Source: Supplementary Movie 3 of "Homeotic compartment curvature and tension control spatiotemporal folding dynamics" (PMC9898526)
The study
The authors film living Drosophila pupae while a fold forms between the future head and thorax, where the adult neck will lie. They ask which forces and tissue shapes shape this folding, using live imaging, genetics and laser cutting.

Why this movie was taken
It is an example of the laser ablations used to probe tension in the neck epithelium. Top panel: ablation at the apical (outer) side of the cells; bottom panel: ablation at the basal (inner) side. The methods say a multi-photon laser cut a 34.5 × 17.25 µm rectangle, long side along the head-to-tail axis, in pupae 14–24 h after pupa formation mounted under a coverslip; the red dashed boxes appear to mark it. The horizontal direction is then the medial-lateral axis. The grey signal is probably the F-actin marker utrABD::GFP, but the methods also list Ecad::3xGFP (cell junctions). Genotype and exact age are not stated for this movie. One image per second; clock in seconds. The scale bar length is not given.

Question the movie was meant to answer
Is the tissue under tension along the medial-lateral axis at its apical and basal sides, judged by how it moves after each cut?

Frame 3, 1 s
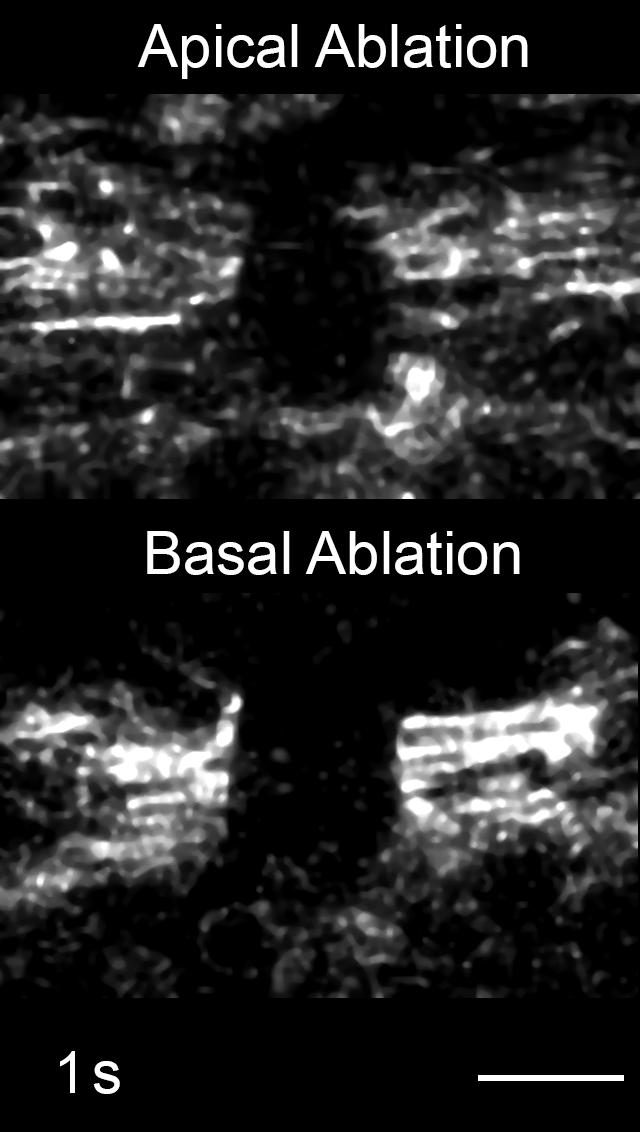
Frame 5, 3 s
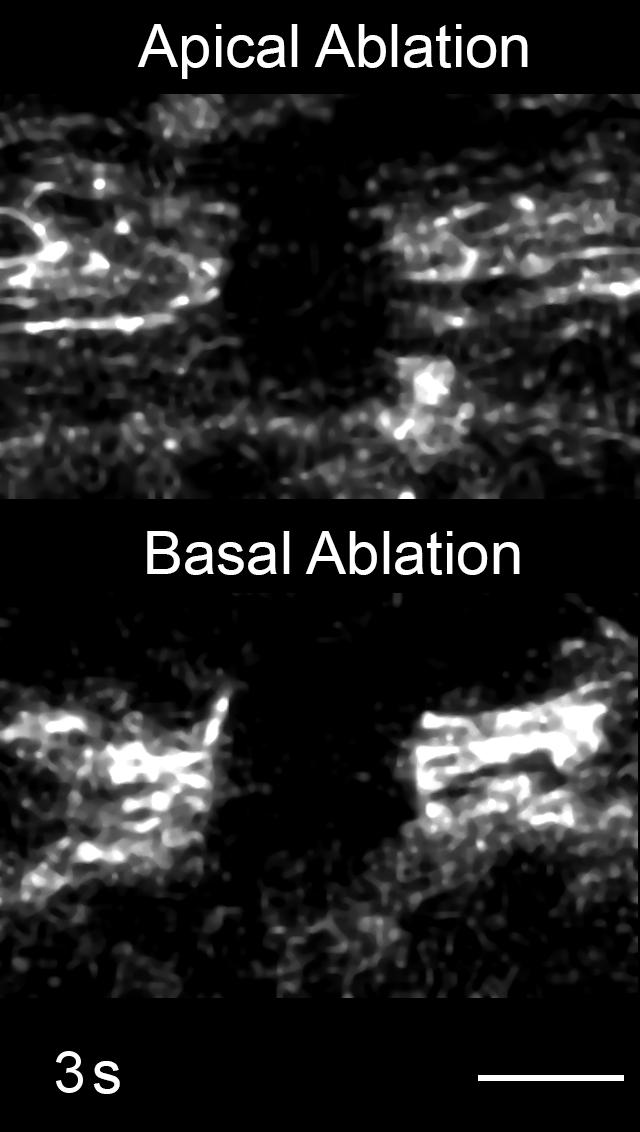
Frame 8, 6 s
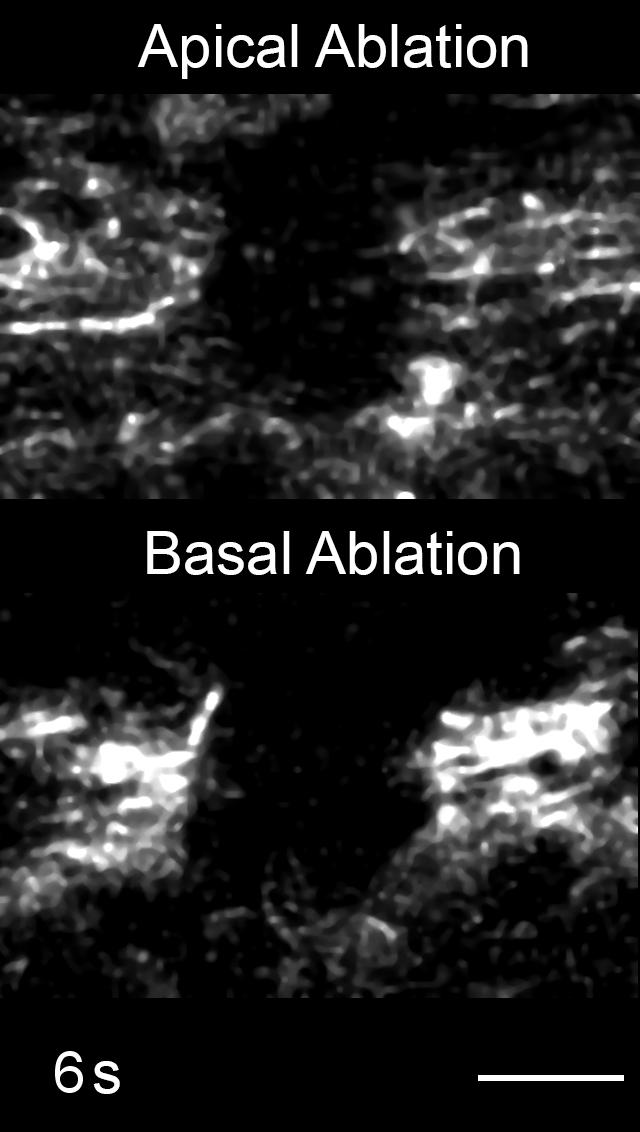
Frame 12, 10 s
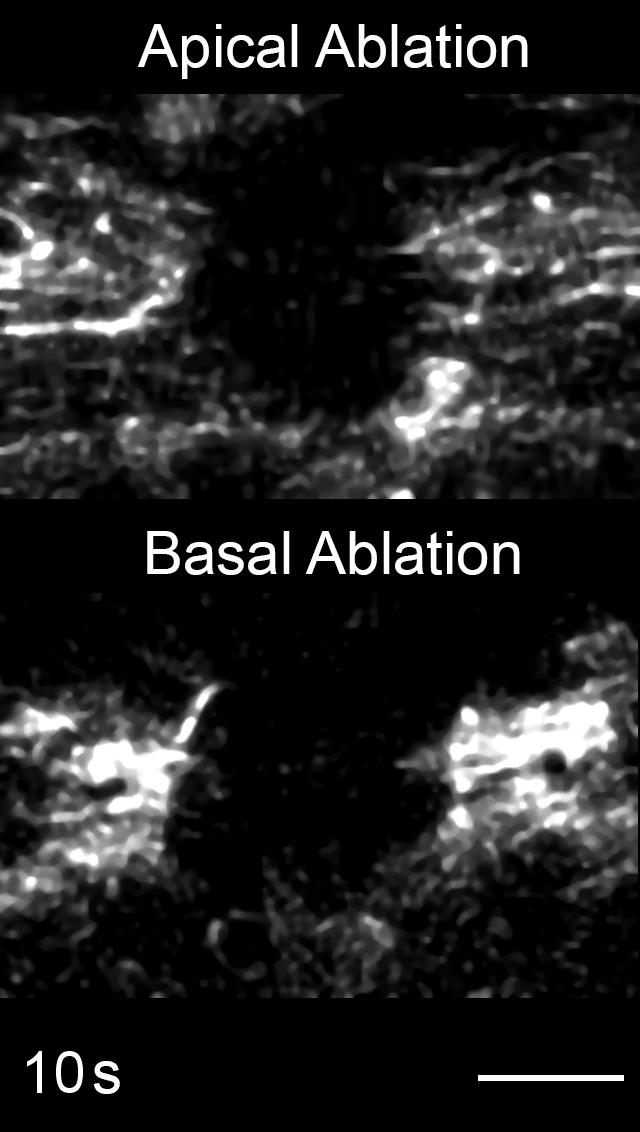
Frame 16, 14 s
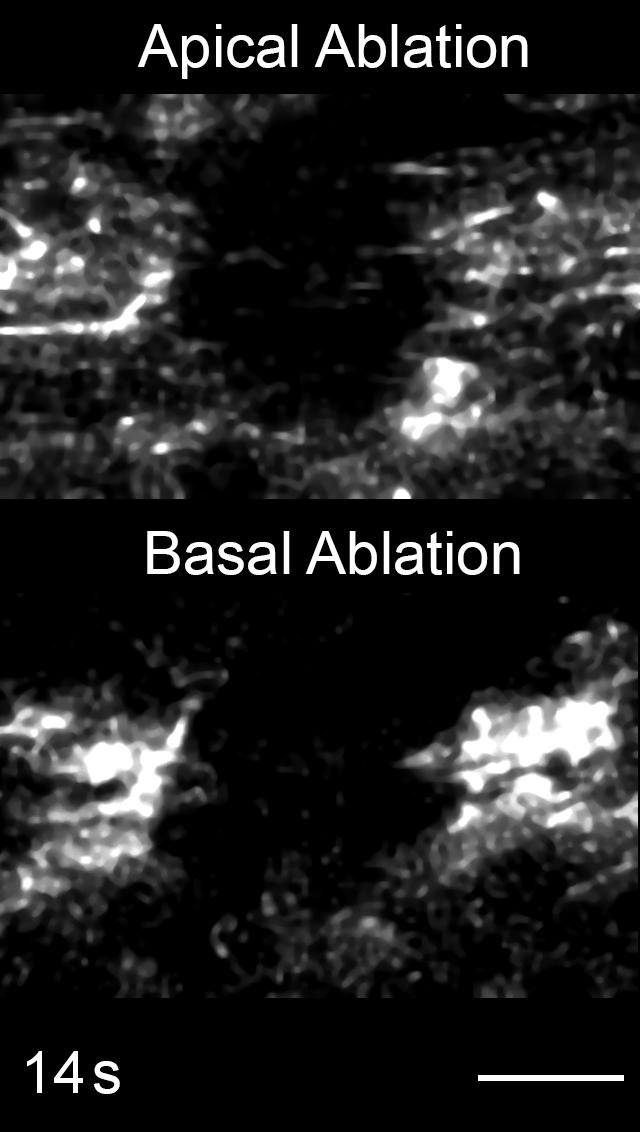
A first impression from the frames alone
Apical side keeps creeping after the basal side has stopped. The frames show both gaps opening similarly at first. The basal faces barely move after about 22 s, while apical landmarks on opposite sides still separate at the end. One reading is that the apical layer yields more slowly or meets more drag, for example from apical matrix. Another is cut geometry: the basal box reaches past the free-looking edge of the bright band and severs its full width there, while the apical cut is a slot in a sheet that is held at both ends. The slot should restrain opening, yet the apical gap becomes about as wide, so geometry alone does not readily explain the longer apical tail. Only one cut per level is shown.

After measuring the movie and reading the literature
Apical cut keeps opening; basal cut nearly stops
In one pair of laser cuts in the fly neck, the outer and inner sides of the tissue spring apart at about the same speed at first, but after half a minute the outer side is still separating about two to three times faster than the nearly halted inner side; why is untested.

The pupal fly neck carries tensile actomyosin networks on its outer (apical) and inner (basal) sides. This movie shows one rectangular laser cut at each level, filmed each second for about 30 s. Everything below rests on that single pair. Whether the difference is general, and what causes it, is untested and cannot be tested with these files.

The pixels support the observation. Tissue beside the wounds first separates at nearly the same speed, 1.10 µm/s apically and 1.21 basally from 1 to 7 s; from 22 to 29 s the speeds are 0.26 and 0.09 (basal 0.15 when tracked backward). All three apical bands outpace all three basal bands, and direct matching 7 s apart agrees in six of six windows. Synthetic stretches are recovered. "Stopped" is too strong for the basal side.

Some measurements are weaker. Only 15 of 26 small apical windows beat the fastest basal one, late creep is weak in the posterior right flank, and posterior edge tracing shows no late opening. Apical sharpness falls by 5-8%.

Basal recoil is one exponential of about 8.4 s. Apical recoil looks like a similar fast phase plus a slow tail, and it reaches farther: along 16 µm of the right flank displacement falls by a third apically but two thirds basally.

Simple drag from the apical matrix predicts that distant tissue lags. Four of six apical flank-bands show no lag and two do, so drag alone is only mildly disfavoured. Geometry is the strongest rival. The basal cut severs a band with a free-looking edge, while the apical slot is held posteriorly, which may prolong opening as well as limit it. The reader's dismissal of geometry is therefore not supported. The levels were also cut in sequence in the same pupa, and the order control covers initial velocity only.

The paper uses 1-7 s velocities. Supplementary Fig. 2b shows these very cuts at 22 hAPF but ends at 7 s. The authors suggest different friction or viscosity for differing recoil velocities, so the mechanism is anticipated; the late tail was not found. The nearest paper opened, on the pupal wing, already reports two-phase recoil; what remains new is an apical-only slow tail in one pair.

Two other movies opened hold no comparable cut. Refitting the authors' 30 s recordings by cut order and band-edge position would decide it.

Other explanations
1. Cut geometry (about 0.4 as main cause). The basal box passes the free-looking edge of the bright band; the apical cut is a slot with tissue at its posterior end. FOR: the posterior right blob moves only 3.7 µm, late creep is weak in the posterior right windows and absent in posterior edge tracing, so the end is held and motion is uneven. AGAINST: landmark tracking gives late motion in 3 of 3 bands. Stretching of uncut strips could not be measured. The reader's argument that geometry does not readily explain the tail does not hold as a test: end restraint can also lengthen relaxation (inference).
2. Sequence (about 0.15). Both levels were cut one after the other in the same pupa; the order control covers only initial velocity (apical after basal N = 13, basal after apical N = 30, both ns). Order in this movie is not stated.
3. Greater apical drag or viscosity (about 0.3, overlaps with 1). Proposed by the authors for recoil velocity. Far-field test is mixed (above).
4. Active shortening of apical actomyosin after the cut (about 0.15): cannot be separated here.
5. Drift, focus or tracking artefact (about 0.07). AGAINST: symmetry, lag matching, synthetic test. FOR: slight apical sharpness loss; early basal sharpness loss and more saturation; up to about 2 µm vertical motion of features flanking the apical cut.

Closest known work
Nearest: PMC10843330 (opened, passages): pupal wing cuts fitted with two Kelvin-Voigt elements, fast under 1 s and slow about 20 s. Same: pupal fly epithelium, two-phase recoil. Differs: no apical-basal comparison in passages read; timescales differ. Left as new: only that, in one pair, the slow tail is present apically and near zero basally after similar initial recoil.
PMC6218478 (opened, passages): wing disc apical versus basal edge cuts; basal recoil 3-5 times faster and matrix-dependent. Differs: velocity within 0.25 s, single edges; no late tail in passages read.
PMC7263567 (opened, passages): basal cuts in follicle cells to 15 s; no apical counterpart in passages read.
PMC9898526 (source, opened): proposes friction differences for recoil velocities.
PMC4656187 (abstract opening only): amnioserosa material properties; lead only.

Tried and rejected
Threshold edge tracing: noisy, and mixed for the claim (4 of 6 apical estimates for, 2 of 6 against). First tracking script failed, corrected in a check. Power-law recoil: worse than exponential for both. Drag-only diffusion: predicted lag missing in 4 of 6 apical flank-bands, present in 2 of 6, so only mildly disfavoured. Right apical border windows (x 591, 615) lost tracking (correlation 0.13-0.26) and were discarded; uncut strips tracked inconsistently (0.73-0.84), so end stretching is untested. One basal window fit did not converge usefully. Movies 2 and 5 hold no comparable cut.

